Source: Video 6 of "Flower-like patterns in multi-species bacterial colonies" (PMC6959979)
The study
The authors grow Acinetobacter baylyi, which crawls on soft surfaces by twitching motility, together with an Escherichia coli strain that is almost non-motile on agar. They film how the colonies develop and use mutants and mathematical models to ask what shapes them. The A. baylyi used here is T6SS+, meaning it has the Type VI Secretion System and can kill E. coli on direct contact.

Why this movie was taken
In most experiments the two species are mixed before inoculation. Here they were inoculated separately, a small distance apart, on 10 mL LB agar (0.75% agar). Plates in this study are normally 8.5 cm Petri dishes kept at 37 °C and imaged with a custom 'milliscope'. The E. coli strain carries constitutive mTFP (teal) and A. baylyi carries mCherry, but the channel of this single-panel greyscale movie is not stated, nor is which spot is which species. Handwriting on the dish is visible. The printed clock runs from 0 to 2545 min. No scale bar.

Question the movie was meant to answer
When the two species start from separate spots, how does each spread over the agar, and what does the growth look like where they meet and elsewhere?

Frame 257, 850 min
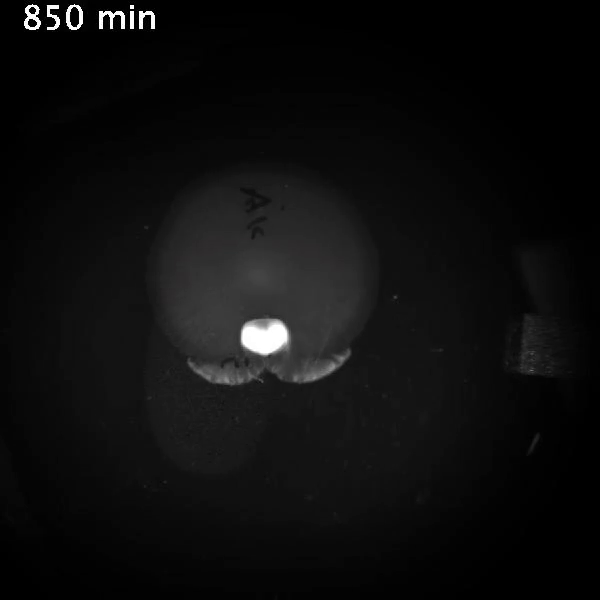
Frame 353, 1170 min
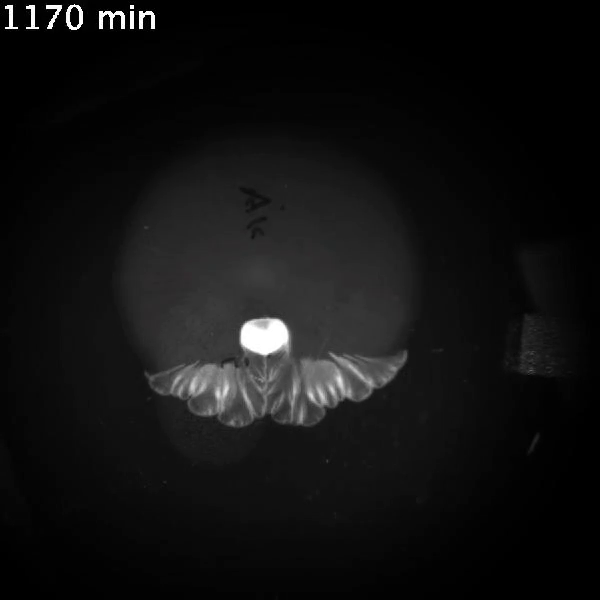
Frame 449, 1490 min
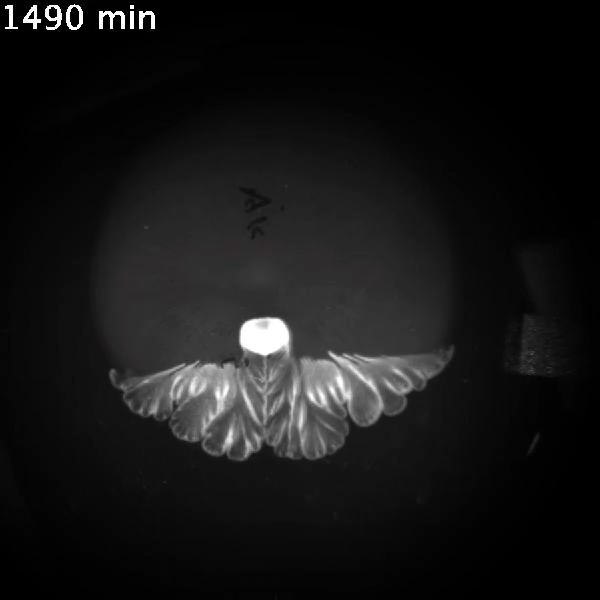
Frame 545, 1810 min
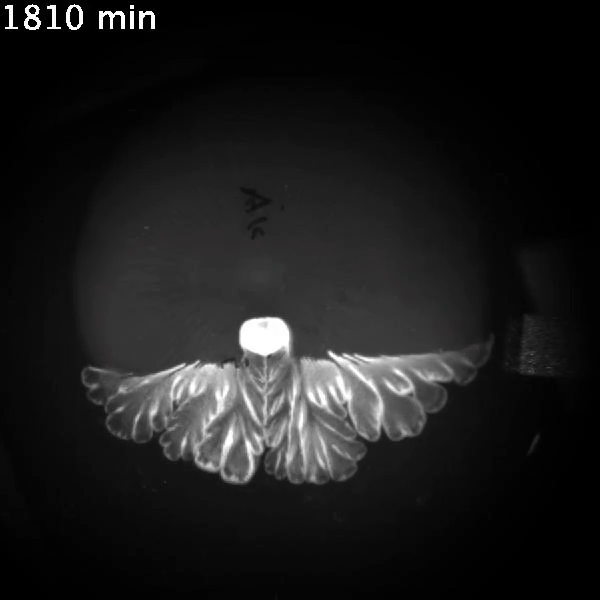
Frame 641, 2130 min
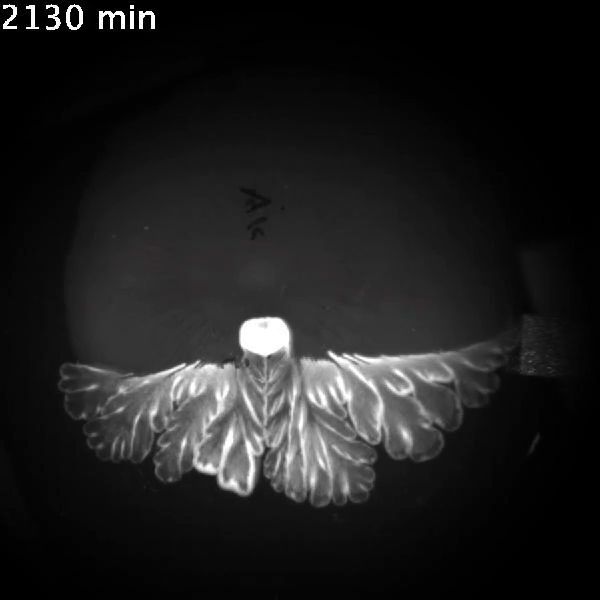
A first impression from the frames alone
E. coli moves sideways along the A. baylyi front, so its sector border is a near-straight chord that cuts across the radial direction. Seen: measured from the original A. baylyi spot, passengers carried purely outward would leave a border along a fixed radius. Instead both borders run almost perpendicular to the axis joining the two inocula. By eye on the contact sheets, the tip on the faster flank moves from roughly 40 degrees off that axis at 650 min to about 50 at 850, 60 at 1170 and 70 at 1490 min. The other side follows a similar but smaller trend. The angle gained per proportional increase in radius looks roughly constant up to about 1490 min, which resembles the logarithmic-spiral border of a lineage gaining share in a range expansion. Established: such borders are expected when one population takes over a front laterally at a constant speed relative to the radial speed. Inference: a T6SS-sensitive, almost non-motile species gains front share from its killer at the edge. Possible causes are growth on fresh agar, sideways shoving, or flow in the surface film. The notes mention tips sliding along the edge but not this geometry.

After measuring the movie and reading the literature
Hitchhiking E. coli spreads sideways along its carrier's edge
In one plate, on both flanks of one colony, almost immobile E. coli picked up by a crawling bacterium was not just carried outward but took over the carrier's moving edge sideways, so its wedge opened from about 27 to about 63 degrees on each side; why it moves sideways is untested.

What is missing comes first: one plate, no mutant, no tracer and no second channel, so the cause is untested. What follows is counted on two flanks of one colony.

When fast-crawling A. baylyi reaches a separate spot of almost immobile E. coli, passive carriage would leave a wedge no wider than the spot's shadow, about 25 degrees either side. At first the bright border sits there (23-28 degrees, 550-650 min). Then E. coli breaks out and the wedge opens on 2 of 2 flanks: about 45 degrees at 850 min, 57 at 1200, 62-64 at 1400-1500 and about 72 on the left by 2150. The first reader was right in kind, but overestimated angles by 4-12 degrees and wrongly thought the flanks differed.

The border is better described by a logarithmic spiral than by a perpendicular chord: angle rises with log radius at 0.54 (left) and 0.61 (right); left residuals are 0.9 degrees against 2.8. A tilted straight line does nearly as well over short spans. Drift and centre choice do not explain the opening.

Three measurements place the change at the border. Branches at 32-42 degrees hardly drift while the border moves out, although other interior windows do drift. All 16 median front leans lie between -13 and +8 degrees, where motion along the front normal would need about 30; some are noisy. A thin bright hook creeps along the outer A. baylyi edge and lobes grow from it.

The main rival is a faster mixed front bulging over its neighbour. Beside the tip the required speed ratio is reached in 3 of 12 windows. It is reached on both flanks just after breakout, so bulging may drive that step. On the left it remains possible later; on the right it fails in 5 of 5 later windows while the border keeps opening. After 1600 min the mixed front outlasts the stalling pure front. The other rival, unseen E. coli already on the edge, shows no precursor until 15-30 min before arrival at 9 angles per flank, but fast growth could hide one.

Sideways speed is 0.62-0.95 of the pure front's in 10 of 10 windows to 1520 min, and 3-5 times the lone spot's spread. My inference is that A. baylyi movement at the rim spreads E. coli while it grows.

The paper says E. coli is pushed and may surf along the boundary, in a segment; I found no measurement of widening in the passages read or figures viewed. In two hitchhiking papers I opened, the motile species holds the leading edge. Gaining sectors are a known kind; this passenger-over-carrier case seems unmeasured.

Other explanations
1. Passive radial carriage: predicts a constant 25-28 deg; rejected on 2 of 2 flanks. <5%.

2. The mixed front is faster and bulges over its neighbour (needs speed ratio k about 1.14-1.17). Sector-wide k: left 1.12-1.14 (nearly enough), right 0.90-0.94 (too low). Local test, just inside against just outside the tip: k reaches 1.14 in 3 of 12 windows (left 2 of 6, median 1.11; right 1 of 6, median 0.92). Against my reading: the first window after breakout (750-850 min) has k = 1.59 left and 1.28 right, so bulging could drive that step on both flanks; on the left it is not excluded later either. After 1600 min the mixed flanks outpace the stalling pure front (0.06-0.09 against 0.01-0.07 px/min; left and right mixed bins noisy). Plate anisotropy confounds k. About 18% as main cause; likely contributor early and late.

3. Sparse E. coli already on the edge growing up in sequence. At 9 fixed angles per flank, median brightness ahead of the tip is flat from 300 to 30 min before arrival (left 1.32-1.41, right 1.25-1.37 times the reference) and rises only within about 15-30 min. No precursor seen, but with fast doubling a sub-threshold one would be only 1-2 deg wide and is not excluded. The rise continues for 50-80 min after arrival, as growth in place would also give. 10-15%.

4. Wrong centre or uneven flanks: rejected.

5. Lone E. coli colony growth: about 3-5 times too slow.

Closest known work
Nearest opened: PMC6959979 (source; passages read). Same movie; pushing and surfing stated. Left as new: the measured sideways opening of the sector, its spiral-like border, and that the motion is off the local front normal.
PMC12376047 (opened, passages): non-motile Pseudosulfitobacter hitchhikes on gliding Cellulophaga; the motile species alone holds the leading edge.
PMC12599307 (opened, passages): Stenotrophomonas in Paenibacillus swarms; the swarmer forms the forefront.
PMC6513619 (opened, passages): mutant sectors and boundary fluctuations in E. coli colonies; one species, no carrier.
PMC10958774 (opened, passages): neutral sectors in expanding E. coli; no spiral border found.
PMC5493792, PMC3610630 (search openings only): faster mutants making sectors; cooperation in range expansions.
Log-spiral borders of favoured sectors and slower expanders invading through dented fronts are recalled as established ideas; my searches did not return those papers, so they are untested leads and lower the novelty.

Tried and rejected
First tip tracker (farthest lateral bright pixel) jumped on the right late because of dim illumination and the bright block; replaced by a front-band brightness step. Low thresholds failed on the left before 1100 min, so fits use 1.7-2.0 (left) and 2.0-2.5 (right). Front detection is patchy in the dim margin after about 1600 min, so late mixed-front speeds are approximate and one central speed is even negative. Right-hand radius is wrong after about 1350 min (296 px), so right fits stop at 1250. An exact perpendicular chord was rejected. 'Texture inside the sector is purely radial' was narrowed to 'nearly so at 32-42 deg'. 'No faster front needed' was narrowed to the right flank after breakout. One run returned no output. No calibrated scale, so speeds stay in pixels.

